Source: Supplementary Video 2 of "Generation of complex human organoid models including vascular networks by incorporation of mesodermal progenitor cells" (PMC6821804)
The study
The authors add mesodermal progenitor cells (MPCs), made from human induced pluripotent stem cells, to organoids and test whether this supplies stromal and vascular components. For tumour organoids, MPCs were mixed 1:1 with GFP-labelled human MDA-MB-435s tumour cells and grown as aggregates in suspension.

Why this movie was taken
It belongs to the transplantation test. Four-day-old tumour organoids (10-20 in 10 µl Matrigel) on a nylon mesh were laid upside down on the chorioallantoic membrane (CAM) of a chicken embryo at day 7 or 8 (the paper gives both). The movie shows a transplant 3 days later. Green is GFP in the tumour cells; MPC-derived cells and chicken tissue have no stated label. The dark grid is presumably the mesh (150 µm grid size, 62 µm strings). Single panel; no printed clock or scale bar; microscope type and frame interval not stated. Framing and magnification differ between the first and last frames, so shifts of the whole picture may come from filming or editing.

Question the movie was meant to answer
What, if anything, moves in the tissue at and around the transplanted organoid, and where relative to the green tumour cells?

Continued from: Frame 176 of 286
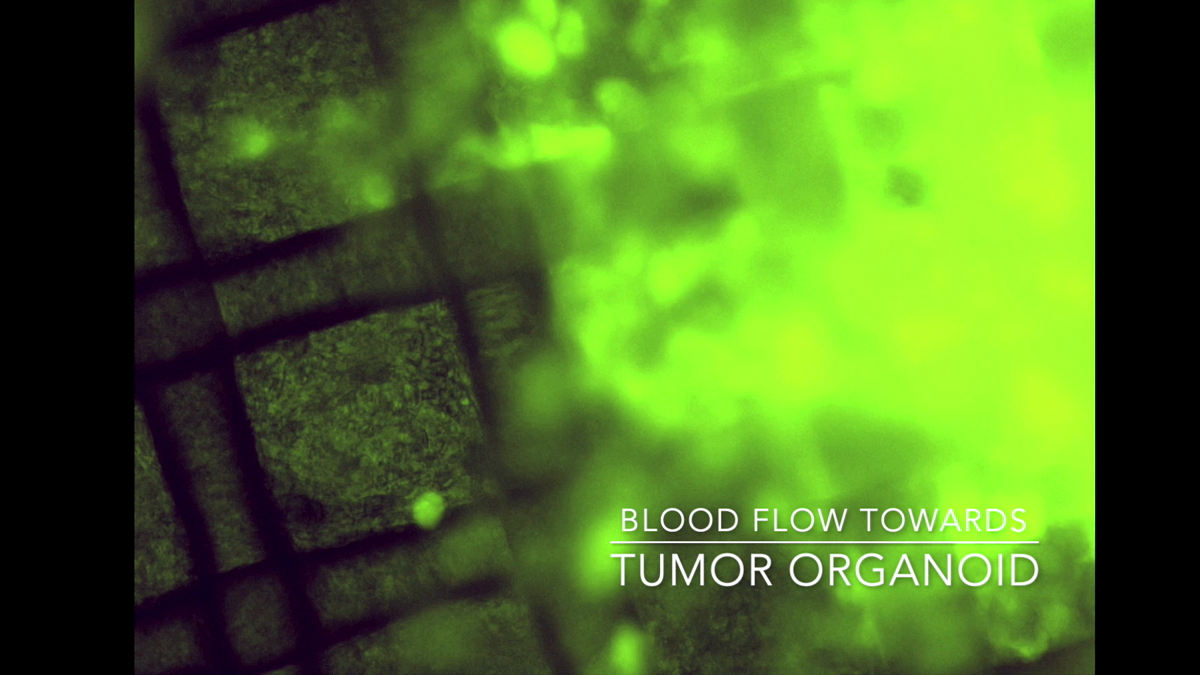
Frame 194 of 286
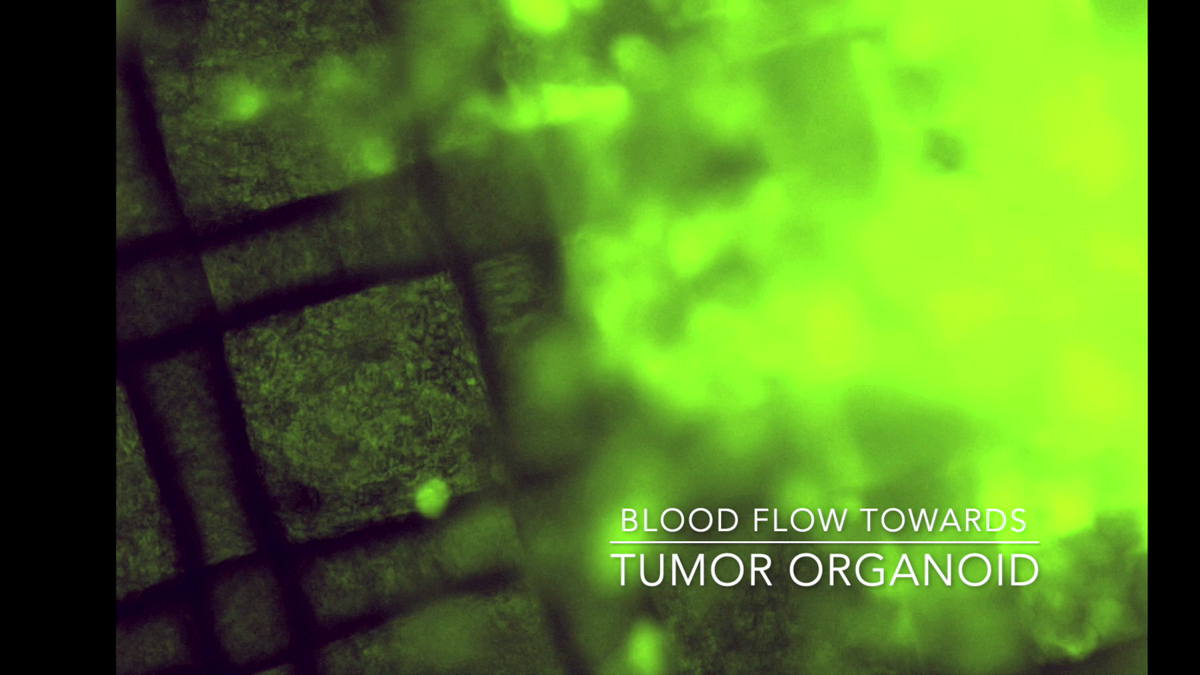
Blood cells move toward the tumour through the same narrow channel, in footage that repeats frames 41 to 59 at higher magnification. They advance about 6 µm beside the lone GFP-positive cell, as they did at the first showing. The grains in the rest of the open mesh square, the dark patch at its corner and the lone cell all keep their places relative to the mesh. Perfusion that can be seen is therefore limited to one path, and the textured tissue around it shows none.

The picture enlarges by a further 7% or so at a fairly steady rate. The dark spot, clefts and outer clusters move apart in exact proportion, so this outward shift is not tumour growth or invasion. The stream stands out because it moves against this common expansion, which carries all other grains alike.

The clefts and dark spot show no passing cells, leaving perfusion within the mass unshown.

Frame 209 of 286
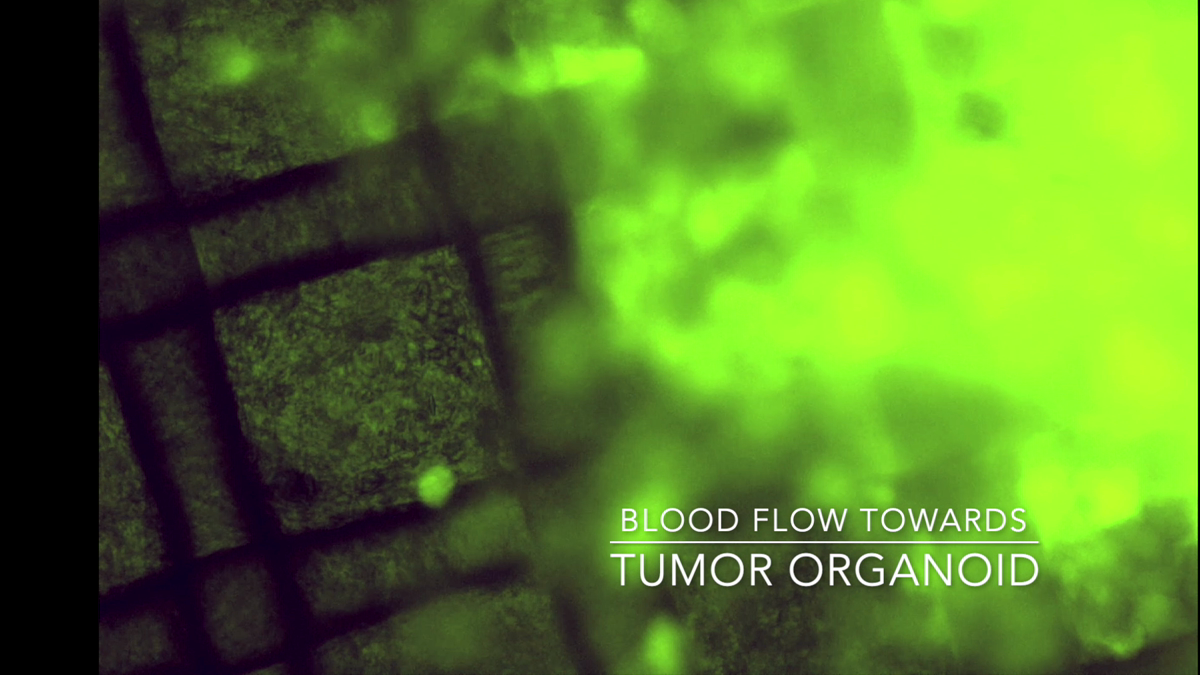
Blood cells continue toward the tumour in the channel beside the lone GFP-positive cell, as at the first showing of these frames (59 to 74). The remaining grains of the open mesh square, its corner patch and the lone cell stay fixed to the mesh. The tumour shows no growth or migration, since its clusters, dark spot and the mesh all enlarge together by a further 7% or so, continuing the editing zoom.

Two large GFP-poor patches in the mass, one near the dark spot and one toward the lower margin, fall about where the next string crossings should lie if the visible grid is extended into the tumour. These two are probably tumour cells dimmed by overlapping strings, not stroma or vessels. The irregular cleft between clusters nearer the margin lies within a mesh opening, so it remains a possible stromal or vascular gap, but no cells visibly pass through it.

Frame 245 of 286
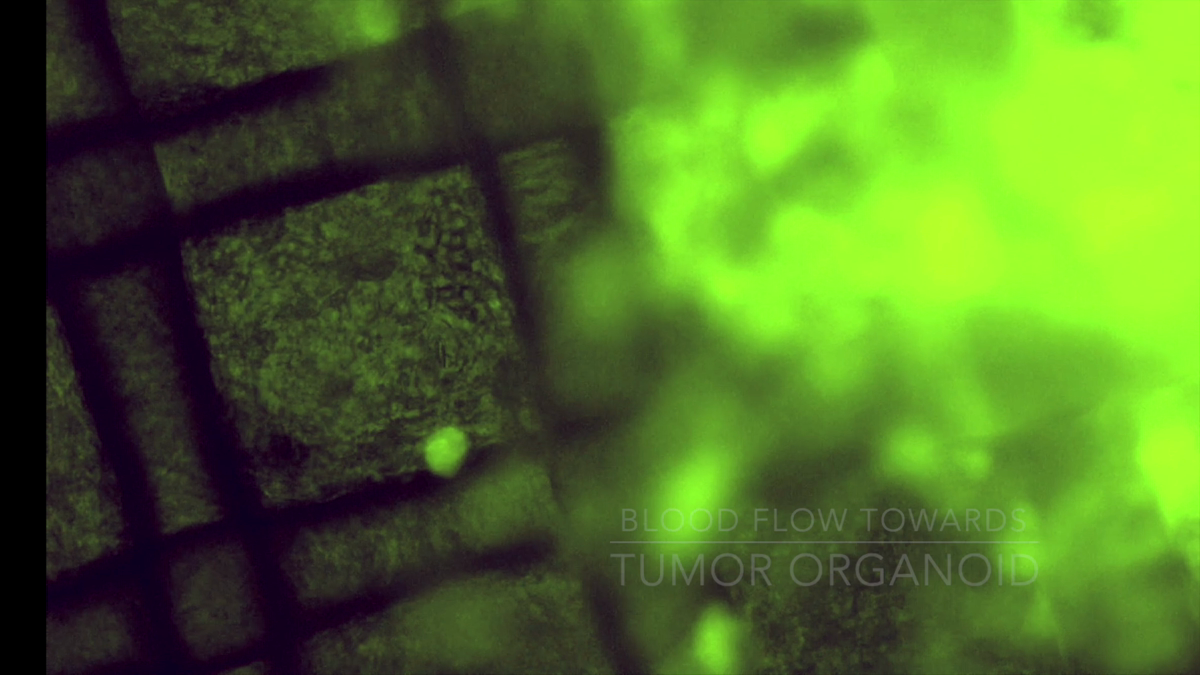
Blood cells advance toward the tumour in the channel beside the lone GFP-positive cell, and quicken during this stretch as they did at its first showing (frames 74 to 110). The elements travel some 15 µm toward the tumour-facing string, while the tumour itself stays unchanged. The rest of the grains in the mesh square and the corner patch stay essentially fixed once the zoom is allowed for. That includes the coarse, elongated grains along the tumour-facing side. Their size would suit red cells, but grains that hold their places are more likely tissue structure or cells at rest.

The dark spot, mesh and lone cell spread apart by the same 18% or so, so the tumour has neither grown nor migrated. The irregular cleft keeps its shape, with no cells passing through.

As the caption fades, similar grains show more fully in the GFP-poor area between the lower tumour clusters. The same kind of CAM tissue probably lies between or beneath outlying tumour cells, but nothing there moves, so it does not show a blood supply.

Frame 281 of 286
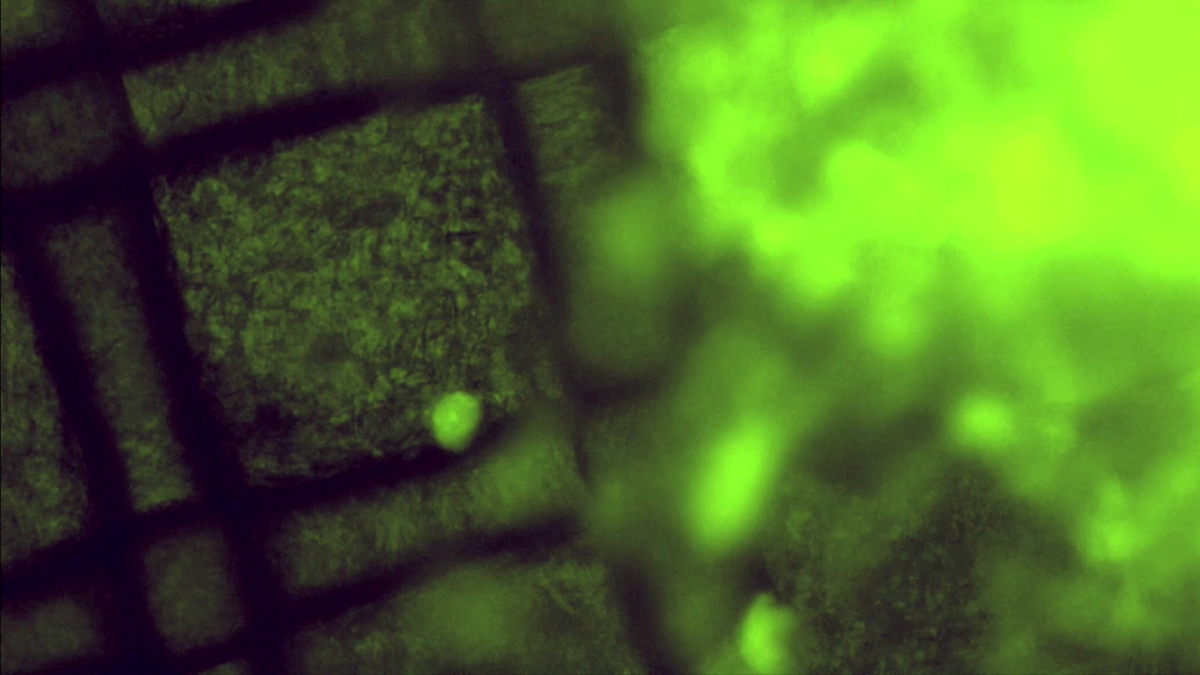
Blood cells still stream toward the tumour in the channel beside the lone GFP-positive cell, at about 0.3-0.4 µm per frame. Most of this stretch repeats earlier footage (frames 110 to 139), but the last few frames run beyond it, and the stream continues there in the same direction.

The other grains in the open mesh square change their look gradually without travelling. Tumour clusters become better defined and the lower grains change in detail over the same frames. A slow focus shift through the tissue explains all of these better than rising GFP or blood moving throughout the square. With the caption gone, the GFP-poor area between the lower clusters shows its grains clearly, and they hold their arrangement apart from this gradual change, so flow among the outlying tumour cells is not seen.

The lone cell, the lower clusters and the mesh spread apart together by about 13%, so the tumour neither grows nor migrates. No cells visibly cross the irregular cleft or the dense mass. The movie therefore supports flow up to the tumour's edge, not perfusion within it.

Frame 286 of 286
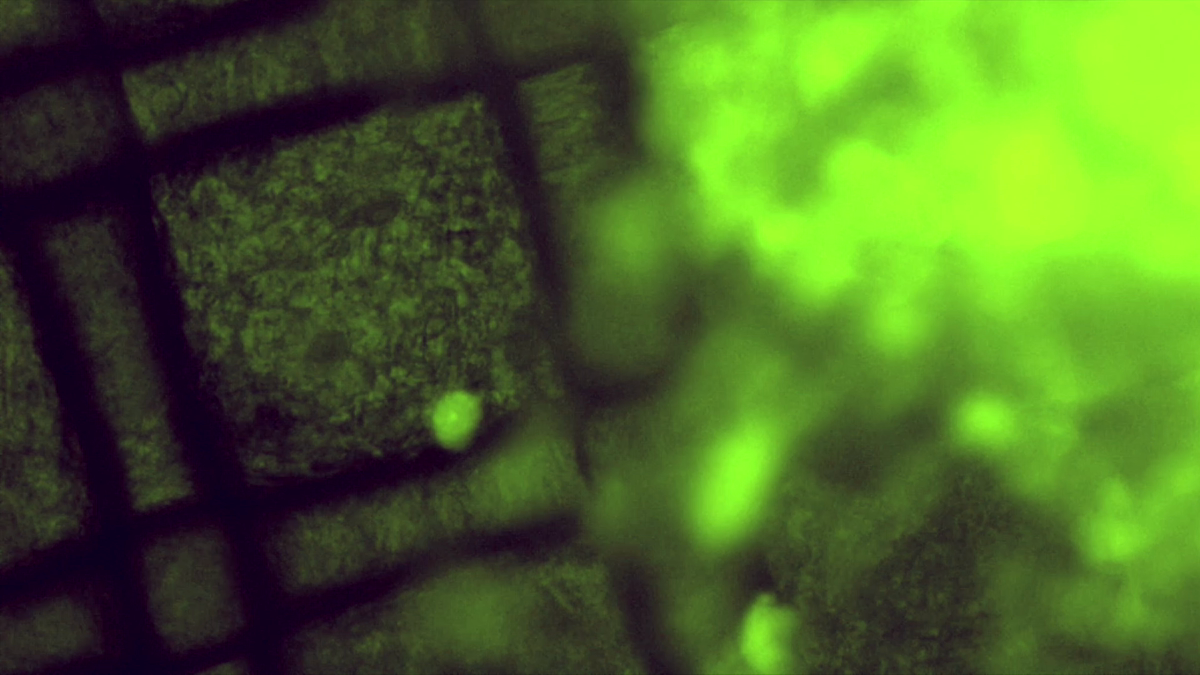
Blood probably still flows toward the tumour as the movie ends, but these last few frames are too short to show it alone. In the channel beside the lone GFP-positive cell, the elements seem to continue their earlier course, and over the closing dozen frames the channel changes more than the tissue around it. The zoom has all but stopped, and the mesh, lone cell and tumour clusters hold still. The grains, dim patches and row of dark marks in the rest of the mesh square also stay put, as expected of fixed tissue around a single perfused capillary.

The grains between the lower tumour clusters keep their arrangement and differ only slightly in sharpness, so they give no sign of flow there.

Nothing visibly crosses the cleft or dense mass. The movie supports the authors' caption for one narrow stream that reaches the string facing the tumour, but where this blood goes next, and whether it enters the tumour, remains unresolved.

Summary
The chick heart drives nucleated red cells through the CAM's dense capillary plexus, which could supply a graft too thick for diffusion if host vessels entered it or joined MPC-derived ones. Three days after grafting, the tumour cells keep GFP and form a dense mass with outlying clusters and single cells. Frame interval is unknown, so times are frame numbers.

One narrow stream of blood cells runs through the CAM toward the tumour. It becomes clear between frames 6 and 44 and continues through 139, always in the same direction, at about 0.3 µm per frame, rising to about 0.55 around frames 80-110 and falling again. All other grains in the open mesh square stay fixed; their gradual change after about frame 120, together with sharpening tumour clusters, fits a focus shift. At frame 140 the clip jumps back to about frame 5 and replays with a zoom, so 140-274 is the same event seen again; only the last dozen frames are new. The apparent spread of the mass is zoom. The tumour shows no growth or migration.

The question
Cells move in a single channel beside the tumour, not throughout the tissue. The channel is about 9 µm wide and visible for about 95 µm. It runs from near the dark patch in the corner of the open mesh square, just past the lone GFP-positive cell, to the string facing the mass. Its cell-sized elements, probably red cells nearly in single file, all travel toward the tumour, which agrees with the caption (readable by frame 61).

The channel is lost at that string, where the view blurs. The grains elsewhere in the square, the streaks behind the tumour-facing string and the grains between the lower tumour clusters show no flow. The tumour cells stay in place. No cells visibly cross the cleft or dense mass, where saturation could hide vessels, so perfusion of the tumour is neither shown nor excluded.

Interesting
Day 3 is a telling moment. In an older study, rat carcinoma grafts on the CAM stayed avascular for about 72 h and were then entered by chick vessels (PMC2025276). A stream that reaches the tumour's edge, with none seen inside, could fit the eve of that step, but hidden vessels are equally possible and the tumour type differs. Labelled lectin or dextran injected into the chick circulation, with confocal sections and human-specific CD31 staining, would show whether the stream enters the graft and whether its wall is host or MPC-derived.

Only one path shows moving cells, whereas in other CAM work red cell motion reveals a whole capillary mesh (PMC8669669). The graft or mesh may have slowed flow nearby, the other capillaries may lie out of focus, or their cells may pass too fast to see. I am confident of the single path, unsure of the reason. High-speed imaging at several depths, with and without a graft, would separate these.

The stream quickens and slows while keeping its direction. This could be pressure from the heart, changing flow at a hidden branch, or uneven frame timing. A recording with a known frame interval and the heartbeat logged would decide.

